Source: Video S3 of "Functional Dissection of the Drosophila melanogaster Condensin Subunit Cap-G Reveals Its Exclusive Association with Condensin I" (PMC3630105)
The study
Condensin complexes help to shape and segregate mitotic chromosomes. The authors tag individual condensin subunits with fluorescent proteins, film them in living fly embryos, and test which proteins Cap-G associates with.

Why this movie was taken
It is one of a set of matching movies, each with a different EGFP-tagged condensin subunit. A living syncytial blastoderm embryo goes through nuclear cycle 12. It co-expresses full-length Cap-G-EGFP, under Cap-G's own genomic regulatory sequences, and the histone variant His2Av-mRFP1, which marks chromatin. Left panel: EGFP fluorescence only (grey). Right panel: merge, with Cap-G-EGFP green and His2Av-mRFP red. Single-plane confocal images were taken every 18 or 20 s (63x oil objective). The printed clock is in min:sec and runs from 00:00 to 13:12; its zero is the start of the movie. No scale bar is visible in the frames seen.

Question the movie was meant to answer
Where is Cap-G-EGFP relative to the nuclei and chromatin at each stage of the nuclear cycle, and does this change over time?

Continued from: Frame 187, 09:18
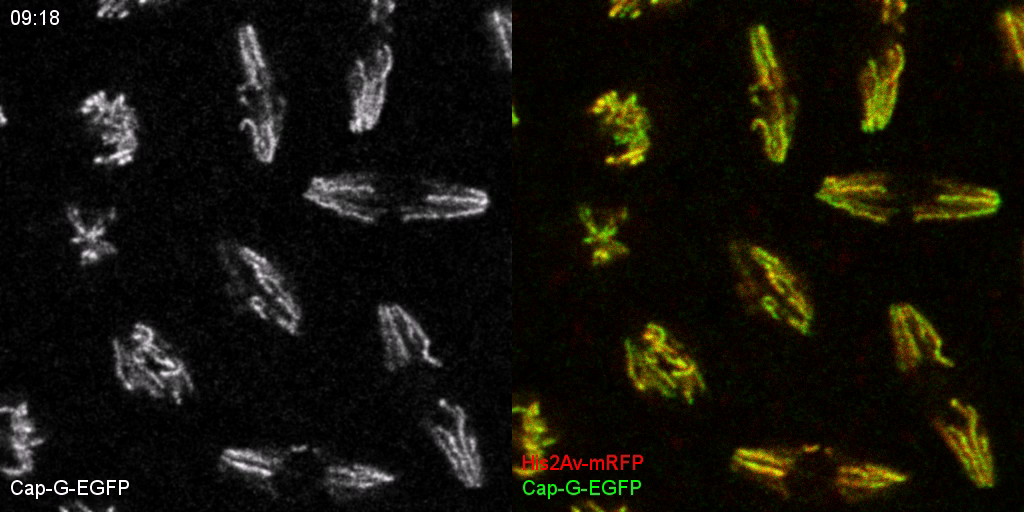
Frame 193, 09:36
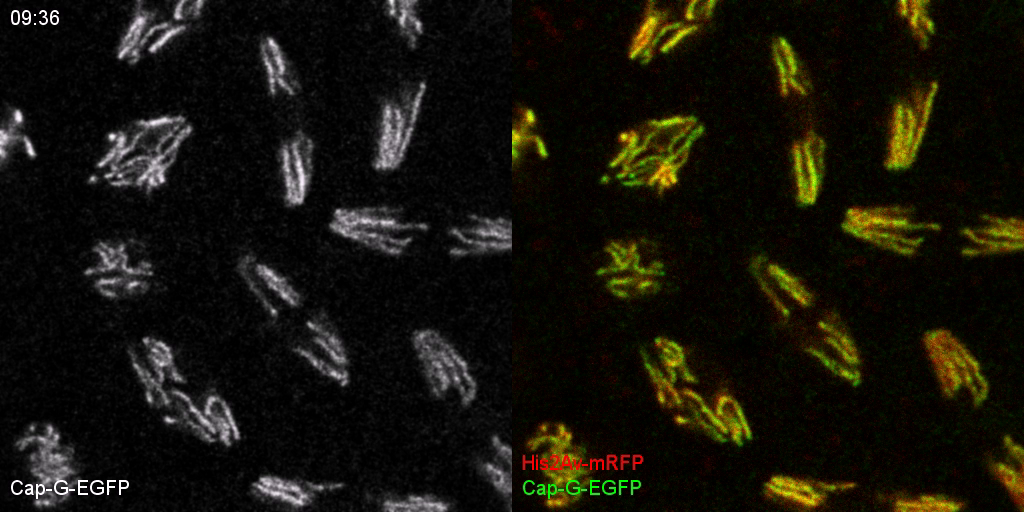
Anaphase is reaching the late nuclei, while Cap-G is starting to leave the most advanced sisters. In the nucleus that separated first, the daughter in full view had Cap-G along its whole length at 09:18; now its pole-facing end is His2Av-rich while its trailing arms keep their Cap-G. Its sister, partly out of view, shows the loss at the opposite, outer end. Release has therefore begun within about 40–60 s of that nucleus's separation.

The central nucleus, an elongated bundle at 09:18, now has two chromatid sets with an opening midzone, about 36 s after it first loosened, matching the pace of the earlier nuclei. Its lower-left neighbour stretches into two clusters still linked by arms, and the upper-left nucleus opens from a compact mass into a lattice of threads, probably as cohesion is lost. The left-hand nucleus spreads into several rods but has no resolved sister sets, so its onset is uncertain.

In the upper nucleus, the curled trailing arms have left the midzone and both sets are straight bundles. This favours long arms being reeled in over lasting entanglement, although single-plane imaging could miss a thin bridge. Cap-G still lines these arms and those of the later nuclei, so separation itself proceeds before release. In the upper-left nucleus, one compact clump is His2Av-rich while several stretched threads look Cap-G-rich, again hinting at uneven loading, but fast motion between channel exposures could contribute.

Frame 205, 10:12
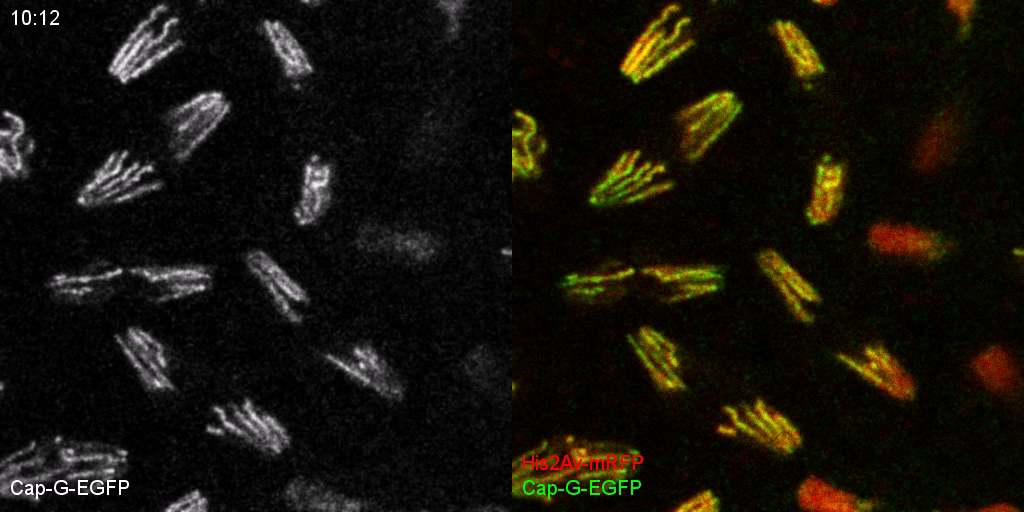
Cap-G release is spreading through the advanced nuclei in late anaphase, after sister separation, and it repeats the same order. The lower-right daughter that began losing Cap-G at 09:36 is almost clear by 09:54 except for its trailing arms. In the right-hand nucleus, the visible daughter set loses Cap-G first at its leading, pole-facing end, while trailing arms keep it at 09:54; by 10:12 only a weak signal remains, strongest at the trailing end. His2Av stays bright, so focus alone cannot explain the change, although focal drift may add to the blurring, especially in the dim upper-right nucleus. The central nucleus's lower daughter shows the same poleward-end loss by 10:12.

Falling Cdk1 activity and phosphatases probably promote unloading; protein degradation could also contribute. The pole-first order may reflect a spindle-linked signal.

The left-hand nucleus meanwhile stretches into two sets with arms nearly touching, and the upper-left nucleus parts its sisters. Both still carry strong Cap-G, so release follows each nucleus's own mitotic progress, about a minute after sisters begin to part.

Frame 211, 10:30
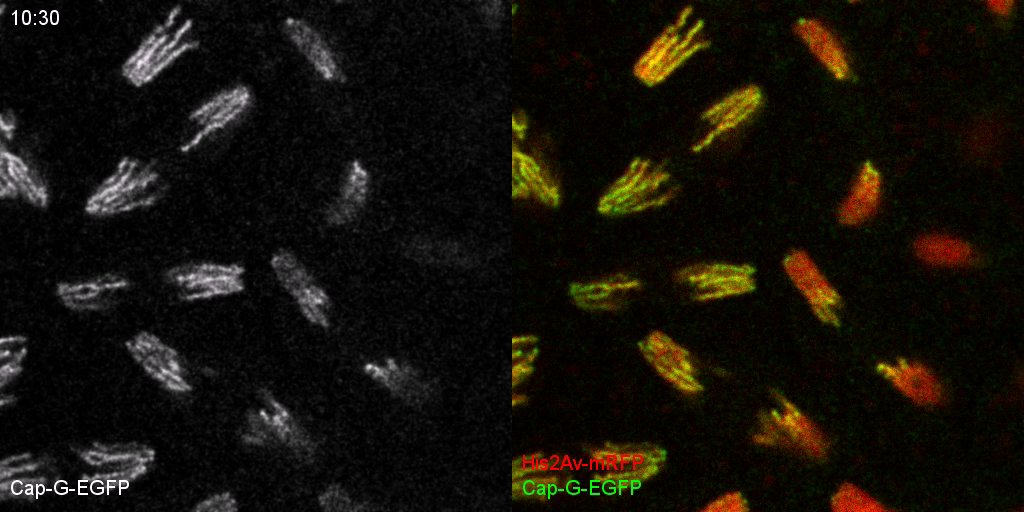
Cap-G release is sweeping along the chromosomes from the poles toward the old midzone, and it is fast. Within 18 s the central nucleus's lower daughter keeps clear Cap-G only on its short trailing tips, while its upper sister loses most of it from the opposite, outer half and keeps threads at its inner end. This mirror symmetry argues against focal tilt or a channel offset and strengthens the pole-first reading. A spindle-linked gradient is a plausible cause: Aurora B at the midzone may protect the trailing arms from phosphatases. The right-hand daughter now has almost no Cap-G but keeps its His2Av.

Where Cap-G has gone, His2Av turns from separate threads into a smooth, blunt mass, so arms are probably packing together or beginning to decondense as telophase nears, though blur could hide threads.

The left-hand nucleus's sisters have now parted clearly and stay Cap-G-lined, so release still follows each nucleus's own schedule.

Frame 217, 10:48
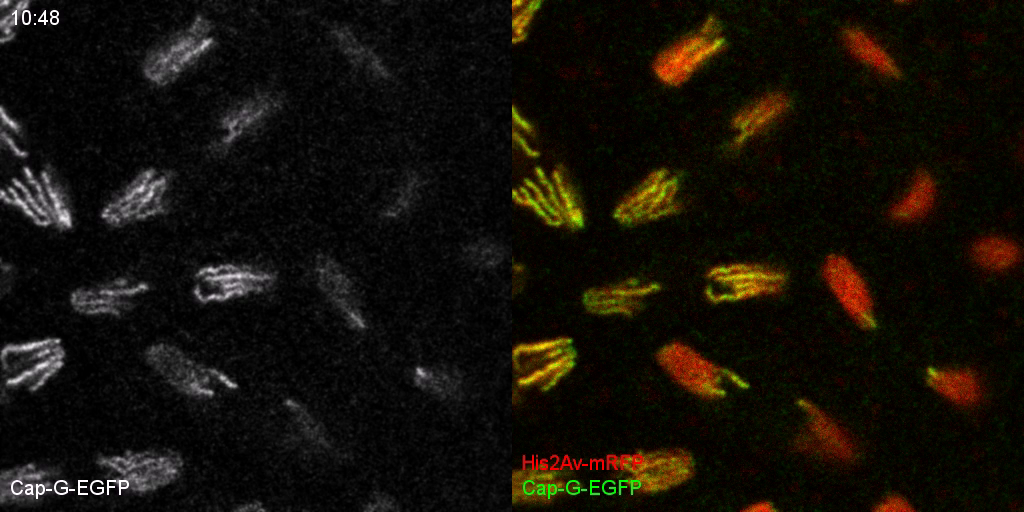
Cap-G release now reaches the later nuclei and nears completion in the earlier ones. The central nucleus's sisters, which kept Cap-G along their inner ends at 10:30, now hold it only at their facing tips. Its lower-left neighbour repeats the mirrored pattern: the upper daughter, still threaded through most of its length 18 s ago, keeps bright Cap-G only on two trailing arms, and its sister keeps a thin inner tail. The left-hand nucleus's inner daughter is just starting, turning His2Av-rich at its poleward end while its trailing arms stay Cap-G-lined. So the order recurs in several nuclei, pointing to a shared anaphase program rather than chance.

Release is also spreading toward the latest nuclei, whose chromatids remain fully lined. One upper-left daughter has lost much of its signal while its sister keeps it, perhaps because the wave reaches one first, but the dimmer daughter's His2Av has also faded, so focus probably contributes. Chromatin that has lost Cap-G again looks smooth and blunt-ended, fitting telophase packing.

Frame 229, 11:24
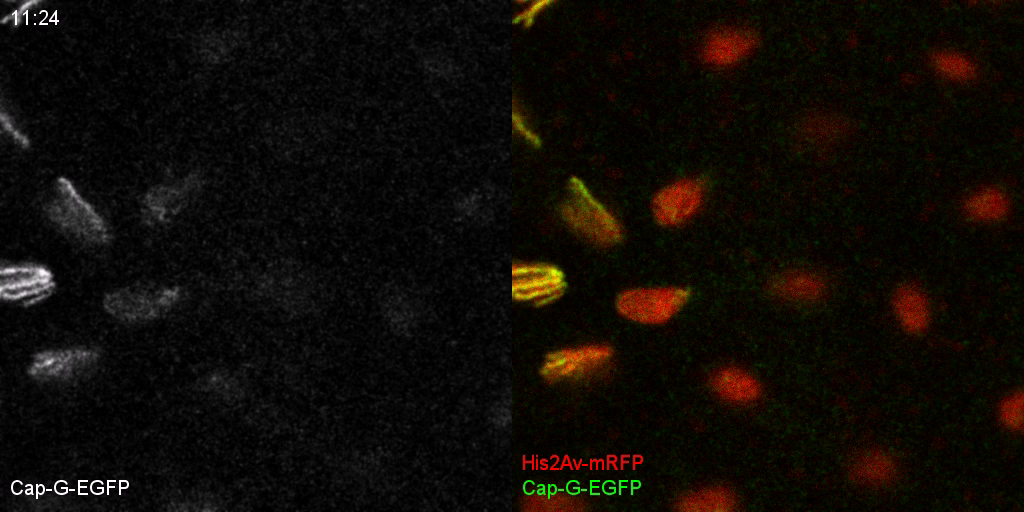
Cap-G release has now swept through nearly all the well-framed nuclei, leaving compact telophase-like chromatin. The upper-left daughter that was still fully lined at 10:48 keeps one bright arm, facing its sister, at 11:06 and only a weak haze by 11:24, while its His2Av stays bright. Loss therefore takes about 36 s and again ends on trailing arms, supporting real release with a lag between sisters. The fan-shaped nucleus beside it starts about 18 s later, keeping one edge thread. A bundle newly drifted into view remains fully lined, so the stagger continues.

Several cleared chromatin masses also shorten into smooth ovals, notably the central pair and the lower-left neighbour's upper daughter. Arms are probably retracting and packing together as envelopes reform, so this shortening apparently does not need abundant bound Cap-G; a small bound fraction could remain. Faint EGFP over some masses does not yet show renewed nuclear import, and focal drift contributes to dimming in the palest nuclei.

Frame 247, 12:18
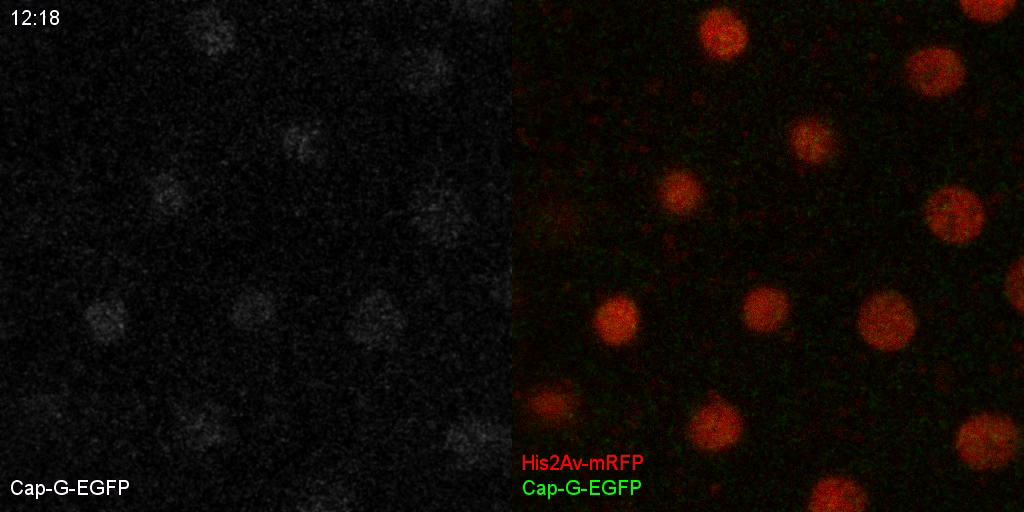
The daughters are leaving telophase and rebuilding interphase nuclei, and Cap-G has lost its chromosome-lining pattern in every nucleus in view. The last fully lined bundle keeps only a bright tip on a blunt mass by 11:42, and no Cap-G threads remain by 12:00.

Tapered chromatin masses meanwhile round up and swell, and His2Av spreads evenly through smooth discs. Chromatin is probably decondensing inside re-formed envelopes that import protein and expand. Nuclei on the side that released Cap-G earlier are generally larger by 12:18, and the later ones smaller and more compact, so the mitotic wave persists as a gradient of nuclear growth.

Cap-G-EGFP is now faint and diffuse but modestly above cytoplasm in many nuclei. In the right-hand nuclei already cleared at 11:24, its level per area has changed little overall, yet their cross-sections have at least doubled, so the nuclear pool has probably grown. This resembles the opening interphase and suggests early import, although better focus could contribute. Renewed nuclear Cap-G thus need not mean condensed chromosomes.

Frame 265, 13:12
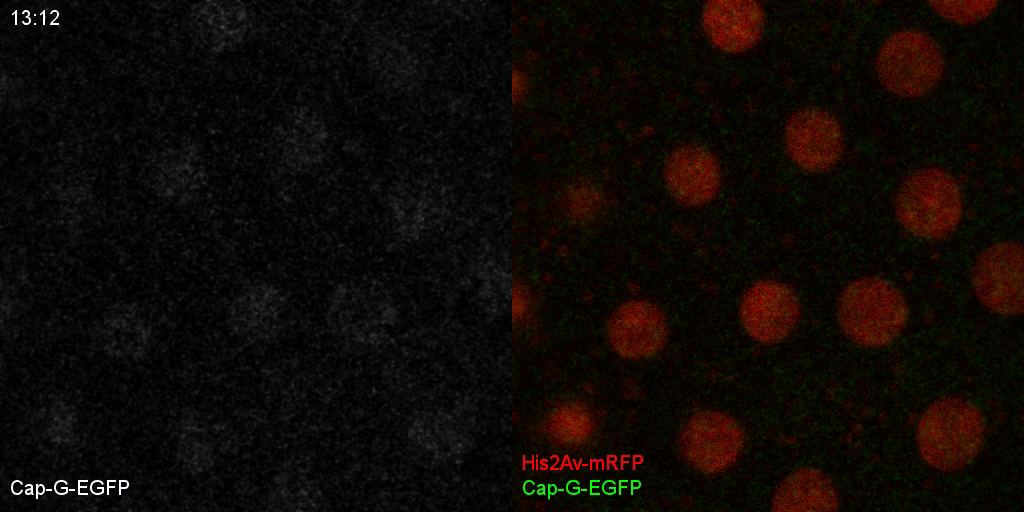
The daughters are now in early interphase of cycle 13, and their nuclei keep swelling as chromatin decondenses, probably driven by import through re-formed envelopes. Nuclei that were small and compact at 12:18, such as the upper middle ones and the one between the left-hand and right-hand nuclei, widen by roughly a third or more, while the larger right-hand nuclei gain about a fifth. The later nuclei are therefore catching up, and the size gradient left by the mitotic wave is shrinking. His2Av dims as it spreads evenly, as expected when similar amounts of chromatin fill larger volumes, though focus could contribute.

Cap-G-EGFP stays faint, diffuse and only slightly above cytoplasm, with no chromosome-like structure. Its excess in most nuclei falls by about a third as they swell, while cytoplasmic signal holds steady. Widening of this size would dilute a fixed pool at least as much, so the nuclei are probably keeping or slowly adding to their Cap-G rather than losing it, but a single plane cannot prove it. The cycle thus closes as it opened: a modest nuclear pool in interphase, strong chromosome binding from prophase, and pole-first release in late anaphase.

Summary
Nuclei sharing one cytoplasm complete cycle 12, and Cap-G moves between a diffuse nuclear pool and chromosomes. In interphase (00:00 to about 03:30), Cap-G is modestly enriched in nuclei with mostly decondensed chromatin, and this pool grows steadily while the nuclei keep their size; one nucleus shows a focal site from 02:42. From 03:54 to 06:36 chromosomes condense in a wave across the field. Nuclear Cap-G at least doubles by 04:48 as the cytoplasm dims, and it loads along the chromosomes, probably promoted by mitotic kinases. As each nucleus gathers its chromosomes (about 05:06 to 07:12), its unbound haze fades and the nearby cytoplasm brightens. Cap-G stays along the arms through alignment and sister separation, which begins at about 08:24, is clear by 09:00 and reaches the latest nuclei by about 10:30. There condensin probably helps resolve sisters and keep arms compact. It then leaves chromatin, visibly from about 09:36 in the earliest nuclei and by 12:00 in all those in view. Daughter chromatin rounds up, decondenses and swells into interphase nuclei by 13:12, with only faint, diffuse Cap-G.

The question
The movie answers the question clearly at the level of nuclei and chromosomes: Cap-G's location changes through the cycle. It is diffuse and slightly nuclear in interphase (00:00), lines condensing chromosomes with an unbound pool around them (04:48, 06:00), and stays on arms through metaphase-like stages and early anaphase (08:24, 09:00). It is lost in late anaphase while His2Av stays bright (10:12, 10:30), then returns to a weak, diffuse nuclear state (13:12). In the matching movies, EGFP-Cap-D2 and SMC2-EGFP are instead lower inside early interphase nuclei than in the cytoplasm, so the interphase Cap-G pool is probably not mainly complete condensin, unless the tags or transgenes alter localisation. It answers finer points only partly. Weak signal cannot separate free from loosely bound interphase Cap-G, single planes obscure the exact loading onset, and renewed import is suggested rather than shown.

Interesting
1. Cap-G leaves each daughter set from the pole-facing end, lasting longest on trailing arms (09:36 to 10:48). Mirrored sisters, and the same order in the matching Cap-D2 and SMC2 movies, make me confident. A midzone Aurora B gradient opposing phosphatases could explain it; such a gradient, with condensin I among its possible targets, is a published model (PMC6706241). Test with fast volumetric imaging, acute Aurora B inhibition or displacement, and photoconvertible Cap-G to distinguish unloading from degradation.

2. One nucleus concentrated Cap-G locally (02:42 to about 04:12) before general condensation, perhaps on satellite heterochromatin, but did not lead mitotic entry. I am moderately sure the site is real, but less sure of its cause, having followed one nucleus. Test with live satellite-repeat or HP1 probes, a second tagged condensin subunit, z-stacks and many embryos.

3. Some segments look Cap-G-rich relative to His2Av, including leading anaphase ends (09:00, 09:18) that later clear first. This could mean centromeric enrichment or different local turnover. Sister sets show a small outward displacement of Cap-G in opposite directions, so motion between channel exposures contributes, but the leading ends stay richer in most daughters after realignment. Confidence is moderate for the gradient and low for its cause. Test with simultaneous two-channel imaging, a Cid centromere marker and local photobleaching.

